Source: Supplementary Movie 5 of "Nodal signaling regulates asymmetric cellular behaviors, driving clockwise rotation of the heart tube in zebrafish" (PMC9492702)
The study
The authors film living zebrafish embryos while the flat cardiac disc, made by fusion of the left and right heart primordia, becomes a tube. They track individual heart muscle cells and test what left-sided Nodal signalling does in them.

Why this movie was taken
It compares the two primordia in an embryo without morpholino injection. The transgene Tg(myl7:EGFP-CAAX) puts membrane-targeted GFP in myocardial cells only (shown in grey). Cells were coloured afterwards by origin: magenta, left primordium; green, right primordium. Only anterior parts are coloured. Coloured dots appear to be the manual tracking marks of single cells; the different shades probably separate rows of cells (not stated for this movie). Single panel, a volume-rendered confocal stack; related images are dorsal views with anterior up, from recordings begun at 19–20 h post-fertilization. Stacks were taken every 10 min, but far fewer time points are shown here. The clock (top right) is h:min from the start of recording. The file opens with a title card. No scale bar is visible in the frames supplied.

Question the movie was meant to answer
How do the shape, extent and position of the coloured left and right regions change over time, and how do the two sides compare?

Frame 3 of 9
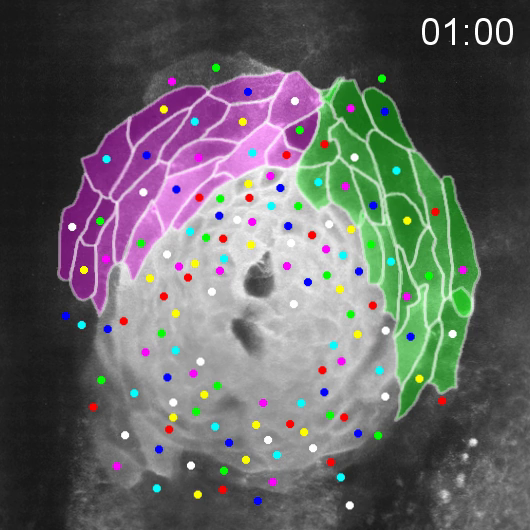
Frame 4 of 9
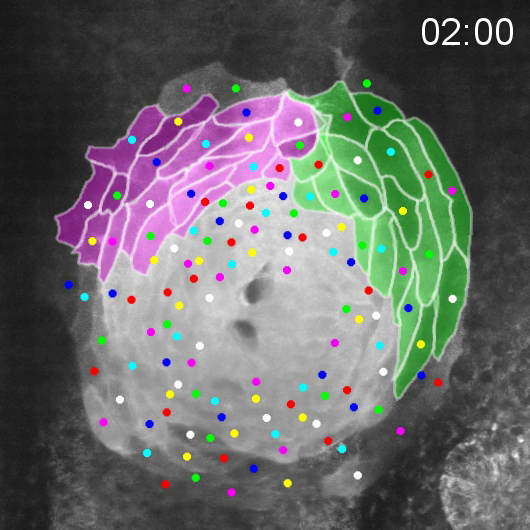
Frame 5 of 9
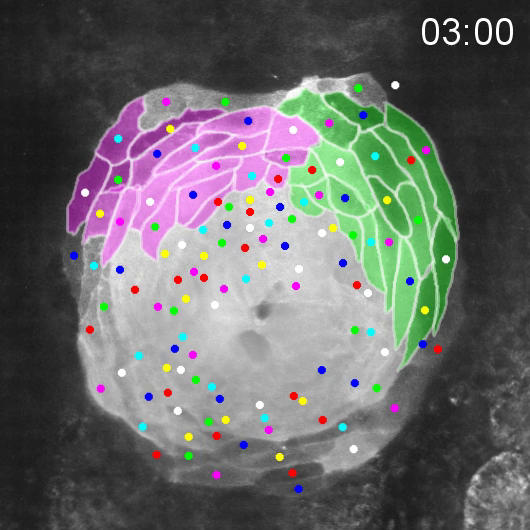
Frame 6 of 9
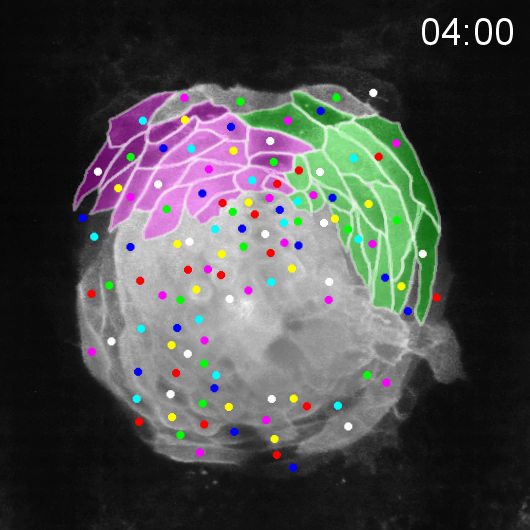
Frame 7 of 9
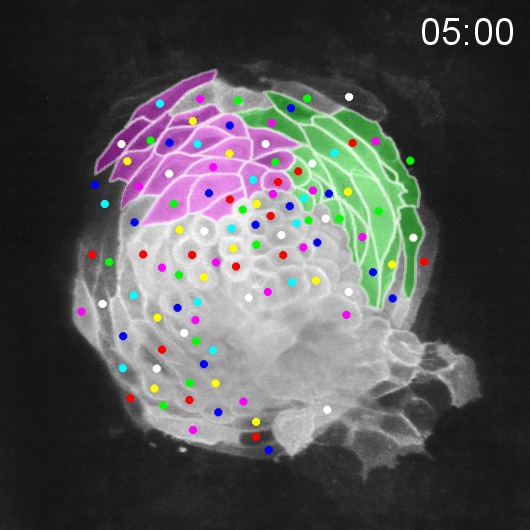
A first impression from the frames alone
A process grows into a ragged sheet of flat myocardial cells. Seen: a process juts out at 4:00 and by 5:00 an irregular sheet of large flat cells with pointed edges extends beyond the fold. Established: involution has been reported to start on the right side of the disc. Inference: these may be involuted cells spreading on a substrate as a lower layer, which would make the future arterial margin actively migratory. They could instead have been exposed by dorsal cells leaving.

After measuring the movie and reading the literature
Flat cells appear as heart rim pulls back
As the flat zebrafish heart disc turns into a tube, a ragged fringe of flat heart muscle cells comes into view at its rear end; three of four fringe edges followed in two embryos stayed still or pulled back while the rim withdrew, and one moved outward.

What could not be tested comes first: these are rendered views without depth, lineage, substrate or progenitor markers, so neither crawling nor involution of these cells can be shown, and rendering before 3:10 hides whether they were already there.

The observation itself is real. At 4:00 a pointed cell juts past the right-posterior rim and by 5:00 a ragged sheet of large flat myocardial cells is there. Movie 4 shows the same embryo every 10 minutes. Rendering changes between 3:00 and 3:10 and between 4:50 and 5:00, exaggerating the hourly differences, but the sheet still emerges within the constant interval.

I followed four fringe edges in two embryos. One of four advanced: the upper right cell's corner moves out about 15 um from 3:10 to 4:10 while the rim beside it moves anteriorly. Two were near-stationary while the rim withdrew: the lower scalloped edge here, by eye only, since its automatic track slipped, and the right edge in the spaw morphant over five hours. One, the morphant's left edge, retreated medially. In a second uninjected embryo, Movie 1, faint cells appear as the rim passes, but then shift outward by tens of pixels in a view that was re-centred, so extension there is undecided.

The fringe is right-posterior in both uninjected embryos and on both sides in the single morphant, whose heart does not rotate. It was not seen in the one cardia bifida embryo at the time points viewed. In the morphant, fixed windows on the right fringe brighten late while the heart dims, which fits reporter onset, but earlier falls, cell movement and gain confound this.

I favour uncovering by rim retraction as the main cause (about 55%), with outward extension of some cells (about 25% as the main cause) and reporter onset as rivals. The reader's lower-layer idea is plausible but inferred; an actively migratory arterial margin is not supported beyond one advancing cell, which tilting could carry.

The paper pictures the fringe uncoloured in Figs 4, 5 and 7 and says right cells are hidden by involution; I found no description of the fringe. Its supplementary figures were not viewed. Nearest known is the tbx1-reporter sheath at the same pole, with right-sided involution and protrusions during jogging also known. What remains new is modest: the motion of four fringe edges relative to the rim.

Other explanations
1. Outward spreading of the cells, active or carried by tilting (about 25% as the main cause in uninjected embryos). For: cell A advances; Movie 1 cells may also. Against: edge B, and Movie 7 right (stationary) and left (retreating). Nothing distinguishes crawling from passive carriage; pointed edges fit anchored or stretched cells too.
2. Reporter switching on in late-differentiating cells (about 15% as main cause; may contribute). For: in one morphant, with display background fixed at 24, a fixed outer window rises 8.8 to 24.3 and a middle window 13.6 to 58.2 while the heart median falls 189 to 169. The outer window also rises 13.6 to 22.2 and 12.5 to 15.5 in two earlier steady windows. Against or confounded: it falls first, 19.7 to 13.5, and the middle window falls 79.6 to about 17 as the bright rim leaves; cells may move into fixed windows, and gain, focus or tissue clearing are not excluded. In the main embryo several cells are outlined as soon as the rim clears them. Not measured in uninjected embryos.
3. Pure display artefact (under 3%): it exaggerates the hourly differences but the sheet emerges within the constant window.
4. Non-myocardial cells (under 5%): the transgene is stated to be myocardial, though stray labelled cells occur in Movie 1.

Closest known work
Nearest: PMC5962599 (Felker 2018; opened, passages read): a tbx1-reporter cell sheath at the base and prospective arterial pole of the cone/tube at 22-24 hpf, trailing outward; its cells later become ventricular muscle. Same place, age and sheet-like form. Differs: progenitor reporter, not myl7 membrane. What is left as new is small: how the edges of the myl7-positive fringe move relative to the rim (4 edges, 2 embryos). Whether fringe and sheath are the same cells is untested.
PMC8230053 (review; opened, passages): summarises Rohr 2008, apex tilting right and involution on the right. No flat sheet in the passages. Rohr 2008 was not found or opened.
PMC12539208 (opened, passages): dynamic actin-rich protrusions in cardiac progenitor cells during jogging; supports the spreading rival in kind; not placed in this fringe.
PMC10560569 (opened): only references matched.
PMC7819464 (not opened; abstract opening): progenitor addition at the arterial pole.

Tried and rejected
Automatic tracking of edge B slid along the edge (x 358 to 399) and was set aside for by-eye positions, which weakens that edge. Contrast enhancement before 3:10 showed no clear flat-cell outlines; not evidence of absence, since rendering there hides weak signal. An earlier draft said Movie 1 cells stay in place after uncovering; the frames show a shift of tens of pixels, so that is withdrawn. Literature searches found no open paper describing the myl7-positive fringe directly. Movie 6 was viewed coarsely. Movies 2, 3 and 8 were not opened.

